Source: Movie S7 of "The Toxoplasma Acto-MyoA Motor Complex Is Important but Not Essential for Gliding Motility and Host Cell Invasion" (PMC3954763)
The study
The authors conditionally delete genes for parts of the actin-myosin machinery of the parasite Toxoplasma gondii, and test what each deletion does to motility on a surface, host cell invasion and egress. GAP45 is described as the protein that anchors the myosin A motor complex to the inner membrane complex beneath the plasma membrane.

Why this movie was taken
It belongs to the live motility assays of gap45 knockout tachyzoites; a companion movie shows a crescent-shaped knockout parasite, this one a spherical one. Extracellular parasites were placed in HBSS on a serum-coated glass dish at 37 °C, without host cells. Green should be YFP, switched on when rapamycin-induced Cre removes gap45, so it marks knockout parasites; it is not a motility or calcium reporter. The grey background is probably transmitted light (not stated). Single panel, 20× objective, one frame per second, clock in min:s from 00:00 to 04:30. The white scale bar is not defined for this movie; it is 10 µm in related gliding movies.

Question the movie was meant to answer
Does a spherical parasite lacking GAP45 change position on the coated surface over time, and if so, along what path and how steadily?

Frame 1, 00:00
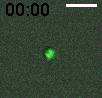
The subject is a single extracellular *Toxoplasma* tachyzoite with no host cell to enter, so any travel must come from its own interaction with the serum-coated glass or from passive drift. A normal tachyzoite is a crescent about 7 µm long that glides without changing shape. In the standard model, myosin A sits between the plasma membrane and the inner membrane complex and pulls short actin filaments rearward. These filaments are coupled to secreted adhesins gripping the substrate, so the cell slides forward. GAP45 bridges the two membranes: it anchors the motor and, from other work, helps hold the pellicle together.

This parasite carries the YFP signal, so Cre has excised *gap45*; YFP reports the excision, not directly how much GAP45 protein remains. Its compact, round outline, roughly 4 µm across if the bar is 10 µm, shows that the crescent form is missing. Probably the pellicle has lost cohesion without the GAP45 tether, although a cell standing on end or in poor health could also look round. No apical or posterior end can be told apart, so no direction of travel can be predicted.

The test is whether a cell without this anchor can still displace itself, and whether it does so along a directed path or only jitters. One frame shows position and shape, not yet motion.

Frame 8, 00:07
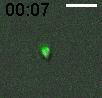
The parasite has shifted its position, but not along a steady track. For about 2 s it moves roughly 1 µm one way, then reverses and travels nearly 3 µm back past its starting point. This return is fastest early on, then slows to about half a micrometre per second, leaving a net shift near 2 µm (if the bar is 10 µm). Normal tachyzoites glide at roughly 1–3 µm/s, so this is slow.

The reversal argues against simple steady flow. It could reflect residual grip and pull at the surface, perhaps by leftover GAP45 or another force source, but Brownian rocking of a loosely held cell remains possible, and there are no neighbours to rule out a shift of the dish.

From about 4 s the cell also looks like a teardrop, its narrow end sideways to rearward of travel. It has probably tilted or is being deformed at an adhesion. The earlier round outline may therefore have been partly orientation; which end is apical remains unknown.

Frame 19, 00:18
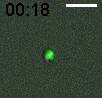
The parasite mostly rocks in place, then makes one short hop, so it still shows no sustained glide. From 00:07 to 00:16 it wanders with small back-steps and ends less than 1 µm from where it began. It then shifts about 1.3 µm within 2 s, leaving a net displacement near 1.7 µm over 11 s (if the bar is 10 µm), far below normal gliding.

Its narrow end swings during the first few seconds, then disappears by about 00:12, leaving a rounder outline. This reversibility fits a cell tilting or pivoting on a small contact, or a soft pellicle relaxing after a local pull.

The quiet stretch suggests some restraint by the surface, with the hop perhaps following release of an adhesion. Active pulling is not required: by rough estimate, a free 4 µm sphere could diffuse a micrometre or so in 2 s. One hop cannot separate residual motor force from thermal motion or drift; repeated steps in one direction would.

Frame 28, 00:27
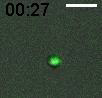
The parasite again moves in short hops separated by a stall, with no sustained glide. It shifts about 1.6 µm by 00:20, wanders for 6 s with small reversals, then jumps roughly 1.2 µm in the last second, ending about 2.5 µm from where it began (if the bar is 10 µm).

The two hops point roughly the same way, a weak hint of directional bias that residual motor pulling or slow fluid drift could produce. During the stall, the long axis of its slightly oval outline turns by about a right angle while its centre moves little. The cell has probably pivoted or rolled on a small contact, though deformation of a soft pellicle is possible. At 00:21 the YFP and the transmitted-light body are offset, probably because the cell moved between exposures.

A free 4 µm sphere could diffuse about this far in 9 s, so the displacement does not yet require motor force.

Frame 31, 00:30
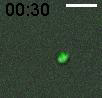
The knockout parasite now makes its most directed run so far. It takes three successive steps in nearly the same direction, roughly 1.1, 1.0 and 0.8 µm, with no reversal and a slight curve. It ends almost 3 µm from where it started (if the bar is 10 µm), and its mean speed, just under 1 µm/s, is close to the lower end of normal gliding.

Diffusion explains this less easily than the earlier hops: by rough estimate, a free 4 µm sphere would typically shift about 1.5 µm in 3 s, and less near glass. Active pulling is therefore more plausible, perhaps by residual GAP45-anchored motors or a force source that does not need that anchor. Fluid drift could also give a smooth run, and 3 s is too short to exclude chance.

The oval body starts roughly aligned with travel, then its long axis swings to a more oblique angle. The cell is probably pivoting or rolling as it advances, unlike a crescent gliding apical end first.

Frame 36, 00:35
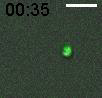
The knockout parasite keeps travelling, now more slowly and along a smooth curve. Five successive steps show no clear reversal, fall from about 0.6–0.7 to 0.4 µm, and add up to nearly 2.5 µm (if the bar is 10 µm). The mean, about 0.5 µm/s, is below normal gliding.

A free 4 µm sphere could diffuse almost this far in 5 s, so the evidence lies in persistence: Brownian steps should not keep turning gradually the same way. Sustained traction, from residual GAP45-anchored motors or a force source that bypasses the anchor, is now more plausible, though weak, curving fluid drift would look similar.

From about 00:33 the body lengthens along its path, with a dim, narrow YFP extension at the front. The cell is probably tilting its narrow end forward, or its soft pellicle is being drawn out; some of the fringe may be channel offset or compression. The narrow end earlier pointed sideways or rearward, so this does not identify it as apical.

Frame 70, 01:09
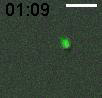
The parasite now seems to be held by the surface, then breaks away. From 00:35 to 01:05 it stays within roughly half a micrometre (if the bar is 10 µm). It then moves about 2.4 µm by 01:09, at a mean near 0.6 µm/s, continuing the gradual turn it was making before it stopped.

The 30 s stall is informative: by rough estimate, a free 4 µm sphere would wander several micrometres in that time, somewhat less near glass. The cell is therefore probably tethered, so some adhesion persists without normal GAP45 anchoring. Steady drift of an unattached cell becomes less likely.

The dimmer, narrower end stays on the same side during the stall, and the move goes roughly that way, while the long axis swings obliquely by 01:09. One reading is that weak motor force builds until a rear adhesion lets go, giving stop-and-go travel. Release followed by diffusion or flow could also cover this distance, so traction is suggested, not shown.

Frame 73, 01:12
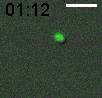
The knockout parasite follows its release from the surface with a second directed run. Three steps of about 1.1, 1.0 and 0.6 µm carry it roughly 2.7 µm in 3 s with no reversal, while its heading bends gradually to one side (if the bar is 10 µm). The mean, about 0.9 µm/s, again approaches the lower end of normal gliding.

This continuation makes release followed by pure diffusion less likely: a free 4 µm sphere would typically shift about 1.5 µm in this time, without a steady turn. Stop-and-go traction fits better, probably from motors that keep residual GAP45 or pull without it, with slowing as adhesions re-form. A released cell carried by curving flow is still possible.

The dimmer side of the YFP signal leads at first, then the outline becomes a more compact oval. The cell may be rolling or its soft pellicle relaxing, but a shift between exposures could create that leading fringe, so it does not identify an apical end.

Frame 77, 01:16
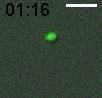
The knockout parasite extends its run instead of stalling again. Four more steps carry it about 2.7 µm in 4 s with no reversal (if the bar is 10 µm). It advances roughly 0.5–0.7 µm/s at first, quickens to nearly 0.9 between 01:14 and 01:15, then eases. The mean, about 0.7 µm/s, remains below normal gliding.

This run has now lasted about 11 s since the cell came free, and its heading has turned by roughly 90° without once bending back. The turn is counterclockwise as displayed, the same sense as in the run from 00:27 to 00:35. Brownian motion could cover the distance but should not keep the steps so aligned, nor the turn so consistent, so sustained traction is more plausible, from residual anchored motors or force that bypasses GAP45. Curving flow carrying a released cell still fits. The renewed speed weakens my earlier suggestion that adhesions were re-forming to slow it.

The oval's long axis swings from oblique to roughly along the path by 01:14, then the outline rounds. The cell is probably pivoting or rolling; the faint leading fringe at 01:16 may be offset between exposures.

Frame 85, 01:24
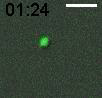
The knockout parasite keeps moving forward, but slows to a crawl and then surges. It covers about 0.3 µm/s until 01:21, roughly 1.2 µm over the next 2 s, then slows again. Its net shift is about 2.8 µm in 8 s (if the bar is 10 µm), with no visible reversal, and its heading bends by roughly 45°.

The crawl is informative because its steps are both small and aligned. By rough estimate, a free 4 µm sphere would jitter about 0.8 µm each second, somewhat less near glass. The cell is therefore probably still in contact with the surface while advancing, which weakens the idea of a released cell carried by flow. The speed changes fit weak traction working against adhesions that grip and let go, though the force source remains unknown.

The oval's long axis turns the same way as the path and ends steeper than the heading. The parasite may be partly steering with its body, or pivoting on its contact.

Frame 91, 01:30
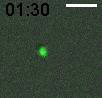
The knockout parasite nearly stalls, then speeds up while its path keeps bending the same way, consistent with traction building against a contact that holds and then gives. It creeps only about 0.4 µm in the first 2 s, then takes mostly longer steps, the last about 1.1 µm, with no reversal. The net shift is about 3.3 µm in 6 s, a mean near 0.6 µm/s (if the bar is 10 µm). Only the last step reaches the lower end of normal gliding.

Since leaving its long stall the cell has made only forward progress for 25 s and has gone round roughly 200° of arc, so it now heads the opposite way to its direction just after release. Diffusion explains this poorly, and neither a steady current nor a shift of the dish would turn the cell round. A local eddy, or a cell swinging on a tether, could still mimic it. The force source, whether residual GAP45-anchored motor or something independent of it, cannot be identified here.

The oval's long axis rotates with the line of travel. Body orientation and heading may therefore be coupled, or both may follow pivoting on a contact. The dim trailing edge at 01:30 could be a channel offset, so it does not establish a posterior end.

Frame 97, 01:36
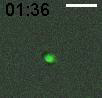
The knockout parasite keeps advancing and has now almost closed a circle. It covers about 3 µm in 6 s, a mean near 0.5 µm/s (if the bar is 10 µm), with no visible reversal. Steps of roughly 0.3–0.8 µm stay below normal gliding.

The heading swings smoothly by another 50° or so, always to the same side. Counting from 00:27, the cell has gone about 330° round one centre at a nearly constant radius of about 4 µm, counterclockwise as displayed. Normal tachyzoites lying on their side also glide in counterclockwise circles (PMC3906025), and the unmodified parasite in a companion movie does so with a similar radius but much faster. Circular gliding is therefore the best reading, even without the crescent body whose curve is often thought to set the path. A cell swinging on a long tether remains possible; random pivoting and steady flow do not fit.

The oval's long axis rotates by a similar amount, staying roughly along the path, so a round cell seems to keep a direction of traction. The dim leading fringe appears after the fastest step, so it may be exposure offset rather than an apical end.

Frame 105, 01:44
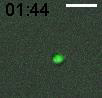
The knockout parasite slows, is briefly held by the surface, then sets off again along the same curve and closes its first full circle. It moves about 0.7 µm in the first second, slows, and barely shifts from 01:39 to 01:41. It then covers about 1 µm by 01:43 and another half micrometre by 01:44. The net shift is nearly 2.8 µm in 8 s, about 0.35 µm/s (if the bar is 10 µm), well below normal gliding.

At 01:43 it passes within about 0.7 µm of where it was at 00:28, having needed some 76 s for one lap, 30 s of it held still. The brief pause is much quieter than the jitter expected of a free sphere, so an adhesion probably held the cell. Restarting forward suggests that traction kept its polarity through the stop; a steady flow would not have carried the cell round to its starting point.

The outline is rounder during the pause, then elongated around 01:42–01:43 along a heading turned by roughly 25–30°. This modestly supports coupling between body axis and path. The cell may be tilting down or its soft pellicle stretching as it pulls free, but movement during or between exposures could exaggerate the elongation.

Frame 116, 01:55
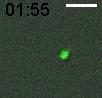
The knockout parasite makes one more quick hop, this time over ground it covered at 00:28–00:31, and is then caught by the surface again. It covers about 1.6 µm by 01:46, roughly 0.8 µm/s, creeps another 0.4 µm by 01:48, then stays within about half a micrometre to 01:55 (if the bar is 10 µm). The hop runs within about 0.5 µm of its first lap and in the same direction, as circular gliding would. A free 4 µm sphere would typically wander about 2 µm in the 7 s of stillness, so an adhesion is probably holding the cell.

The oval's long axis turns by roughly 45° during the hop, then barely swings until 01:53. A body on one loose pivot should rotate thermally by tens of degrees in that time. The contact therefore probably resists turning as well as sliding, for example through a broader patch or several adhesions. The axis ends steeper than the heading, so their coupling is only approximate.

Without GAP45 the cell can evidently still grip. Its weak point may be sustaining traction or releasing adhesions, although the hold itself reveals nothing about motor force.

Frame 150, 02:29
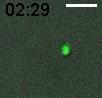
The surface holds the knockout parasite through a second long stall, then the cell moves on along its circle. From 01:55 to 02:22 its position differs by no more than a few tenths of a micrometre. By 02:29 it lies about 1.7 µm away, a mean of roughly 0.25 µm/s since release (if the bar is 10 µm), and it has resumed the same counterclockwise direction.

Counting from 01:48, the hold lasts roughly 35 s, comparable to the first. The oval's axis hardly turns until about 02:18, which supports a contact that resists rotation as well as sliding. Long-lived adhesion without normal GAP45 anchoring therefore looks recurrent. The two long holds ended at different places on the lap, which argues against one sticky spot on the glass as the cause.

By 02:29 the bright part of the YFP signal is narrower and closer to the line of travel, with a dimmer side in front, as in the first stall. The cell may have tilted or stretched as its contact yielded. Diffusion alone could carry a released cell this far in 7 s; it is the resumed direction, rather than the distance, that favours weak traction.

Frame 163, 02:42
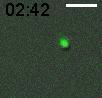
The knockout parasite follows its release with a short forward run, is caught again, then restarts along the same circle, so the stop-and-go cycle continues. It advances about 1.4 µm by 02:33, roughly 0.35 µm/s, then stays within about a tenth of a micrometre until 02:39. It creeps on by 02:42, for a net shift near 2.3 µm in 13 s, about 0.18 µm/s (if the bar is 10 µm), far below normal gliding. The run continues the 02:29 shift round the same centre, which makes weak traction more plausible there than diffusion or flow from a released cell.

The oval lies roughly along its path at 02:31 and tilts by some 15–20° as the run ends. During the pause its axis hardly turns; it swings by a further 30° or so at 02:40, in the same second that the cell moves off. Turning and sliding are therefore held and released together, as in the previous stall, and the body turns the way the path is bending. The dim front persists during the pause, so motion between exposures does not fully explain it; a tilted or narrowed end is likely, but not identifiably apical.

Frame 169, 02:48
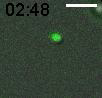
The knockout parasite turns its slow restart into a directed run along the arc it travelled at 01:09–01:14, and a passing object now offers a first check on drift. The cell creeps about 0.3 µm/s until 02:44, steps roughly 0.6 and 1.1 µm, barely moves from 02:46 to 02:47, then jumps about 1 µm. It travels about 3.2 µm in 6 s, a mean near 0.5 µm/s (if the bar is 10 µm), below normal gliding and with no visible reversal. Its track lies only about 0.4–0.7 µm inside that of the first lap, so this is a second turn of nearly the same circle.

From 02:45 an out-of-focus body, probably another cell or debris floating above the glass, crosses the field's edge in roughly the opposite direction, at up to about 3 µm/s. A shift of the dish or uniform flow would move both the same way, so weak traction gains support. The force source remains unknown.

The oval lies along the path with its dim side leading until about 02:46, then axis and heading turn the same way, consistent with their loose coupling.

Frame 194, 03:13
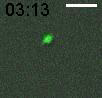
The knockout parasite runs down into another hold, with its body already turned along the arc ahead. It creeps about 1.6 µm in 8 s, roughly 0.2 µm/s, slows further to 03:00, and stays within about a tenth of a micrometre to 03:09. It then moves about 0.8 µm by 03:13, on a heading bent by roughly 45° to the same side as before. The net shift is near 2.7 µm, a mean of about 0.1 µm/s (if the bar is 10 µm), far below normal gliding. A free sphere could diffuse farther in 25 s, so the distance alone shows no motor force, while the quiet hold again implies an adhesion.

The axis turns by roughly 30° during the creep, toward the direction later taken. It then stays fixed to within a few degrees through the hold, and turns by another 10° or so only as the cell moves off at 03:13. This contact therefore also resists turning. A body that stays close to the tangent of its circle fits traction along the cell's own axis, although both could follow a rigid swing about a tether. The dim leading end persists while the cell is nearly still, so it is probably a real taper or tilt, but not identifiably apical.

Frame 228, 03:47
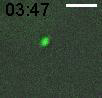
The surface catches the knockout parasite again, and this hold lasts to the end of the interval. The cell creeps about 0.7 µm by 03:19 and 0.3 µm more by 03:24, then shifts only a few tenths of a micrometre by 03:47. The net shift is about 1.3 µm in 34 s (if the bar is 10 µm), negligible beside normal gliding. A free 4 µm sphere would typically wander several micrometres in the last 23 s, so adhesion again persists without normal GAP45 anchoring.

The creep follows the body's long axis, narrower end first, which fits weak traction but is too short to prove it. The axis turns by only about 10°, in the sense of the circle, while the cell creeps, and then stays fixed to within a few degrees. As in the earlier long holds, the contact resists turning as well as sliding.

During the hold both ends of the oval look dimmer than its middle, so the dim end is no guide to which end is apical; the body is probably thinner toward both ends or slightly tilted. Since 02:48 runs have become rarer; the motor may be weakening, or adhesions may be releasing less readily.

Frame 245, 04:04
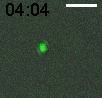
The surface's hold on the knockout parasite loosens into a slow forward creep rather than a sudden break. The cell advances about 0.5 µm by 03:50, slows to under 0.1 µm/s until 03:58, quickens to about 0.2 µm/s by 04:01, then eases. The net shift is about 2 µm in 17 s, about 0.1 µm/s (if the bar is 10 µm), far below normal gliding, and it again follows the arc of the first lap, within about 0.3 µm.

A large out-of-focus body drifts over or very close past the parasite between about 03:48 and 03:50, just as the hold gives way. It may have nudged the cell or stirred the fluid, so this release need not be spontaneous. However, the creep goes on for some 10 s after the body has gone and does not follow its direction. A free 4 µm sphere could diffuse farther, but its steps should be larger and less aligned. The cell is therefore probably still in contact, with weak traction dragging it as adhesions yield gradually.

The oval's axis turns by roughly 20–25° and lies close to the line of travel by 04:01. Dish drift would not turn the cell, so this modestly favours traction, although tethered pivoting remains possible. By 04:04 the cell is slightly rounder, which fits changing tilt better than a fixed front end.

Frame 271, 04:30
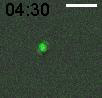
The surface holds the knockout parasite to the end of the recording. After the creep fades, its position varies by only about 0.2 µm over 26 s (if the bar is 10 µm) and its oval axis hardly turns, whereas a free 4 µm sphere would typically wander several micrometres. The contact therefore probably resists both sliding and turning. The YFP signal stays compact and similarly bright, so the cell has probably not lysed, but this says nothing about motor activity. Force may have faded, or adhesions may no longer be releasing.

Over the whole movie, this spherical parasite does change position, and along a defined path. After wandering until 00:27 much as a loosely held sphere would, it goes round about 1.7 turns of one circle, roughly 4 µm in radius and always counterclockwise as displayed, in short runs mostly below normal gliding speed separated by long holds. No step larger than the jitter goes backward. Diffusion and uniform flow cannot do this, so slow, interrupted circular gliding is the best reading; a swing on a long tether is harder to exclude.

Grip and a direction of traction thus persist after *gap45* excision. The source of the force, whether residual GAP45 or a mechanism independent of it, remains unresolved.

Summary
In the standard model, a tachyzoite glides when GAP45-anchored myosin A drives actin-coupled adhesins rearward against the substrate. GAP45 also holds the pellicle's membranes together (PMC4231161). This YFP-positive parasite has excised *gap45* and appears round to oval, probably because its pellicle has lost cohesion, yet it still grips the glass and moves. It hopped and rocked until 00:27, in steps no larger or more directed than diffusion would give. It then began a circle about 4 µm in radius. The surface held it from 00:35 to 01:05, and it closed the first lap by about 01:43, at up to about 1 µm/s while moving. A second hold lasted from 01:48 to 02:22. Shorter runs carried it round most of a second lap, slightly inside the first; after 02:48 it mostly crept, and it was still from about 04:04. Slow circular gliding, working against adhesions that hold and release, probably explains this best. The force source is unknown: it could be leftover GAP45 protein or a mechanism that bypasses it. In other work *gap45* knockouts from the same type of system were reported to stay motile although the motor complex moves to the cytosol (PMC5242020), whereas a different GAP45 depletion left no gliding trails (PMC4231161).

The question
Yes, this spherical knockout changes position, along a circle but unsteadily. From 00:27 to the end it goes round about 620°, or 1.7 turns, always counterclockwise as displayed. Because the path is a loop, net displacement is only about 3.3 µm, while the distance travelled after 00:27 is roughly 45 µm, under 0.2 µm/s including holds (if the bar is 10 µm). The runs at 00:27–00:35, 01:05–01:46 and 02:39–02:48 show the travel; 00:35–01:05, 01:48–02:22, 03:24–03:47 and 04:04–04:30 show the main holds. The movie answers path and steadiness clearly for one cell. It supports active motion strongly, since no step larger than the jitter goes backward after 00:27, but it includes no immobilised control.

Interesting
1. Circular gliding survives without the crescent shape. Normal tachyzoites circle counterclockwise (PMC3906025), and the unmodified, *myoA* knockout and crescent *gap45* knockout parasites in the companion movies turn the same way; the unmodified one has a similar radius but makes more than four turns in 50 s. The sense and size of the circle may therefore not depend on overall body curvature. Confidence is high for the circle and moderate for active gliding, since a cell swinging on a long tether could look similar. SAG1 trail staining and cytochalasin D would help separate these.

2. Long holds show that grip outlasts *gap45* excision, so traction or adhesion turnover may be what fails. The *myoA* knockout in the companion movie also stops for long periods, so this may be a general result of a weakened motor. Confidence is high for attachment and low for the cause. Shear-flow detachment, TIRF or interference-reflection imaging of the contact, and traction-force microscopy could test it.

3. The body axis stays close to the tangent of the circle, turning while the cell moves and staying fixed while it is held, and the cell restarts in its old direction after every hold. A round cell therefore seems to keep some polarity. Confidence is moderate for the coupling and low for which end leads, since tilt is unresolved and both ends can look dim. An apical marker with three-dimensional imaging, plus GAP45 staining afterwards, would test polarity and leftover protein.

